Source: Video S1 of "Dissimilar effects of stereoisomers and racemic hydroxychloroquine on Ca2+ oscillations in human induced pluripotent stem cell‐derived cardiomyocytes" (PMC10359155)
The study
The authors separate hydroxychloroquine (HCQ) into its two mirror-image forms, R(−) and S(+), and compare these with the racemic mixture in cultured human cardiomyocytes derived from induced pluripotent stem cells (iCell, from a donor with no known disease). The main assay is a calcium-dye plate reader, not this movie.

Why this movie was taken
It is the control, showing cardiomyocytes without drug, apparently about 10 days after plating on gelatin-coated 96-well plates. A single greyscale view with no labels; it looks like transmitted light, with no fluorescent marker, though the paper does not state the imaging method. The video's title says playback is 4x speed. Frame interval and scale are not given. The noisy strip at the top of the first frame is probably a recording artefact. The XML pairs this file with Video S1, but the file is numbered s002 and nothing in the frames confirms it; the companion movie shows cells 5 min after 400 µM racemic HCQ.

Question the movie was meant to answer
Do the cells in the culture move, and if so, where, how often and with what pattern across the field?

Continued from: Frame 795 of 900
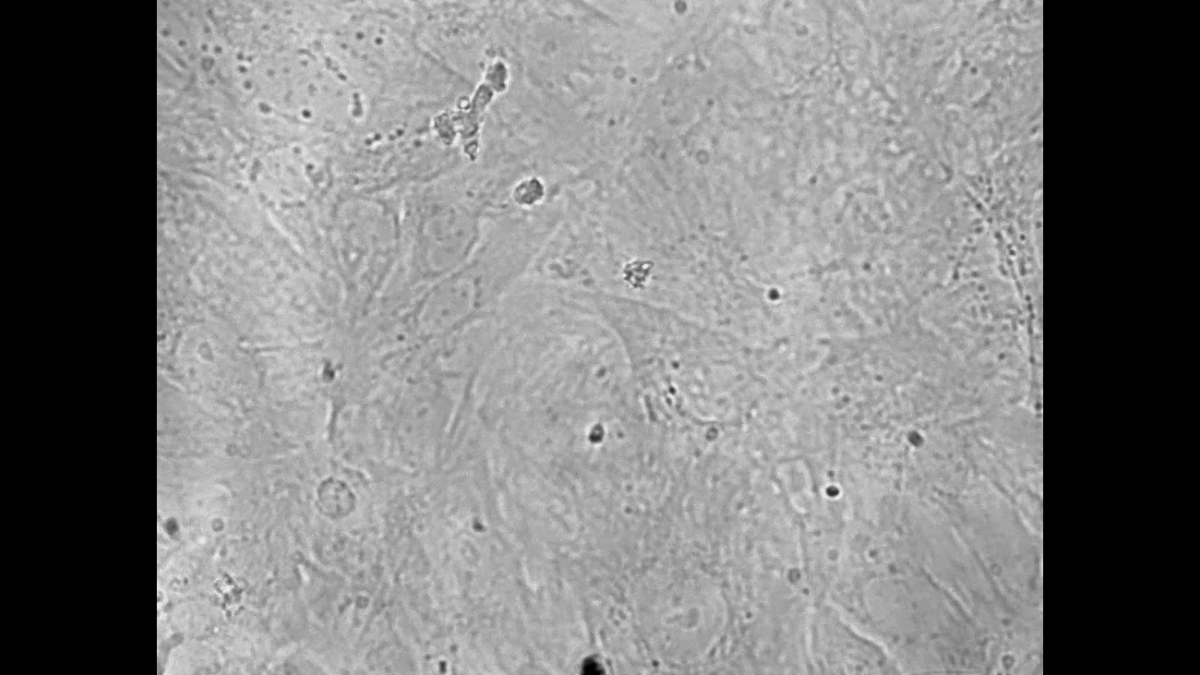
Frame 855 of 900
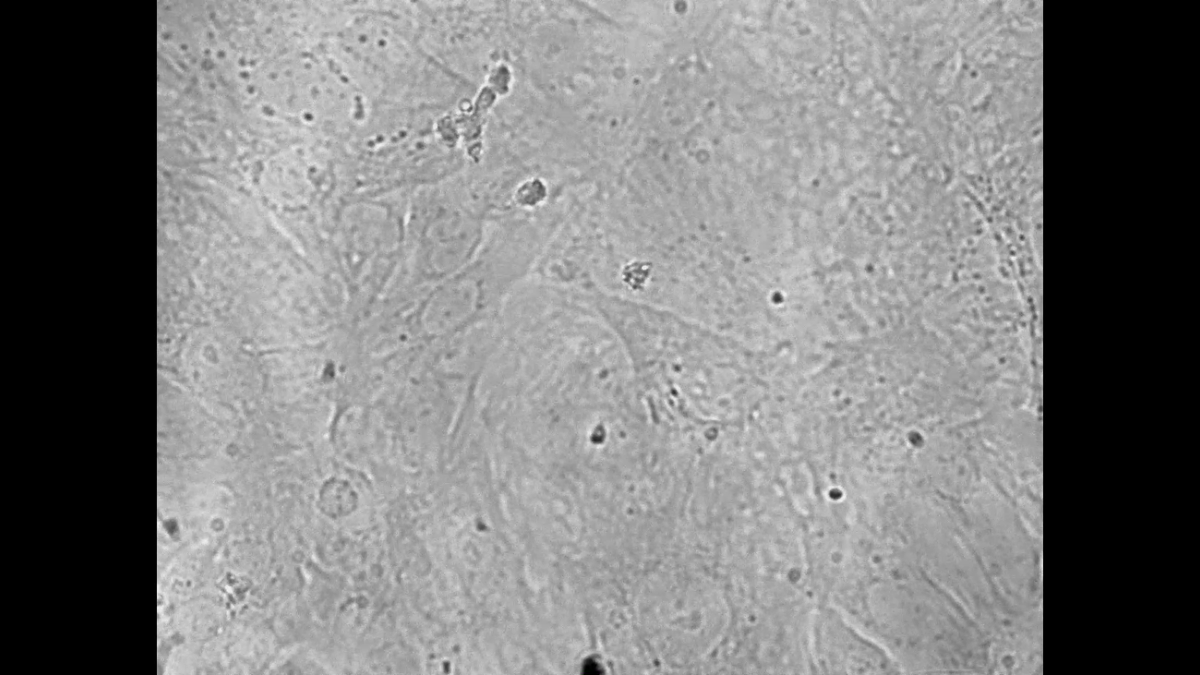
The replayed sheet beats twice more after relaxing from the contraction at 795, from about frame 818 to 825 and 839 to 846, and is at rest by 855. The intervals are about 24 and 22 frames, with no pause. Both contractions are full-sized; a view taken only near 825 catches the first as it is released.

Release is quick, within a few frames, and each contraction lasts about 6 to 8 frames. Such short shortening needs prompt calcium removal, and the long stillness that follows leaves most of the cycle for refilling the sarcoplasmic reticulum.

The round nuclear outline, the granule-laden cell and the dark granule farther over take part in both beats and start within about two frames of the cluster. The sheet therefore keeps its synchrony as well as its rate. Slow drift is shared by all cells and absent from the dust-like marks, so nothing migrates.

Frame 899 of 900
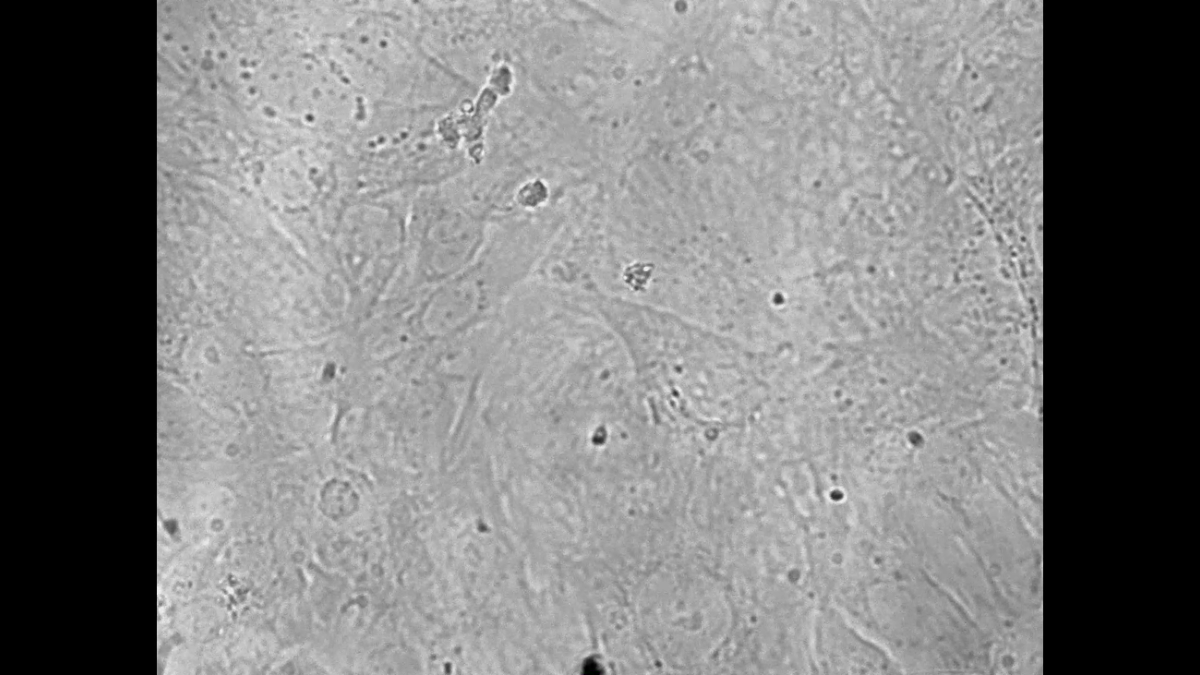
The cardiomyocytes contract twice more, from about frame 862 to 870 and 884 to 891, 22 frames apart, and finish at rest. Both beats are as strong as any before. The compact dark granule swings crosswise as each is released, near 870 and 892, after the cluster has begun to fall back, so it marks the end of a beat and not a late start. The dark granule farther over and below moves toward the cluster in both, as shortening on its own side would produce.

The last frames match the end of the first pass, which confirms that these are the beats seen near 412 and 433 and not independent ones.

Overall, the untreated sheet beats as a unit, about once every 22 frames, with fixed local directions and steady strength. Adjacent patches shorten or are stretched in the same beat. One pause of about 32 frames interrupts the rhythm everywhere at once. Neither strength nor resting shape changes over the record, and the slow shared drift comes from the stage, not from migrating cells.

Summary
In cardiomyocytes generally, spontaneous depolarisation admits calcium, the sarcoplasmic reticulum releases more, and myosin shortens the sarcomeres until calcium is cleared. These untreated cells showed the mechanical result. The recording opened in a contraction that relaxed by frame 7. Nineteen more followed in the first pass, with onsets usually 20 to 25 frames apart (mean about 22), each lasting about 8 frames. Strength was steady. One interval, from 240 to 272, was about 32 frames; the whole sheet paused, and the next beat was no stronger.

All cells drifted together past fixed dust-like marks, then jumped back at 453. The second half repeats the first, frame 453 matching 3 and 899 matching 449, so about 450 frames are independent. The companion movie opens with the same field and beats, labelled as its control recording. Its segment 5 min after hydroxychloroquine shows no detectable beating.

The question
Yes, the cells move: they beat in place, without migration. Over 90% of the field is displaced at the peak of a beat, and none detectably between beats. Motion is largest near the granular cluster, around and below the round nuclear outline, in the granule-laden cell and beyond the dark granule farther over. The rounded body and clump move least. Onsets fall within about two frames across the moving regions, so the sheet beats synchronously, but each patch pulls along its own axis and some tissue is stretched. No contraction at twice the rate was present. Without a frame interval I cannot give beats per minute.

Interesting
1. The sheet starts together but releases unevenly. The compact dark granule swings crosswise as the cluster relaxes, in all 19 later beats. Some cells may relax late, or the tissue may rebound. I am sure of the swing, not its cause. In other hiPSC-cardiomyocyte sheets, contraction started at several sites and relaxation at a centre (PMC7511828). Calcium or voltage imaging with motion tracking would separate these.

2. The single pause silenced every patch at once and lasted about one and a half cycles, probably a late pacemaker firing. I am sure of the pause, moderately sure of its source. Hydroxychloroquine lengthens beat intervals and makes them more variable in rabbit sinoatrial cells, and lengthens them in hiPSC-cardiomyocytes (PMC9130770), so a control's own irregularity matters. Long electrode-array recordings would show how common such pauses are.

3. Fine streaks between the cluster and compact dark granule sharpen with contraction and fade at rest. They may be tensed fibres or a wrinkled surface; a plain patch does not sharpen, so general focus change is unlikely. Labelled sarcomeres, with and without blebbistatin, would show which.

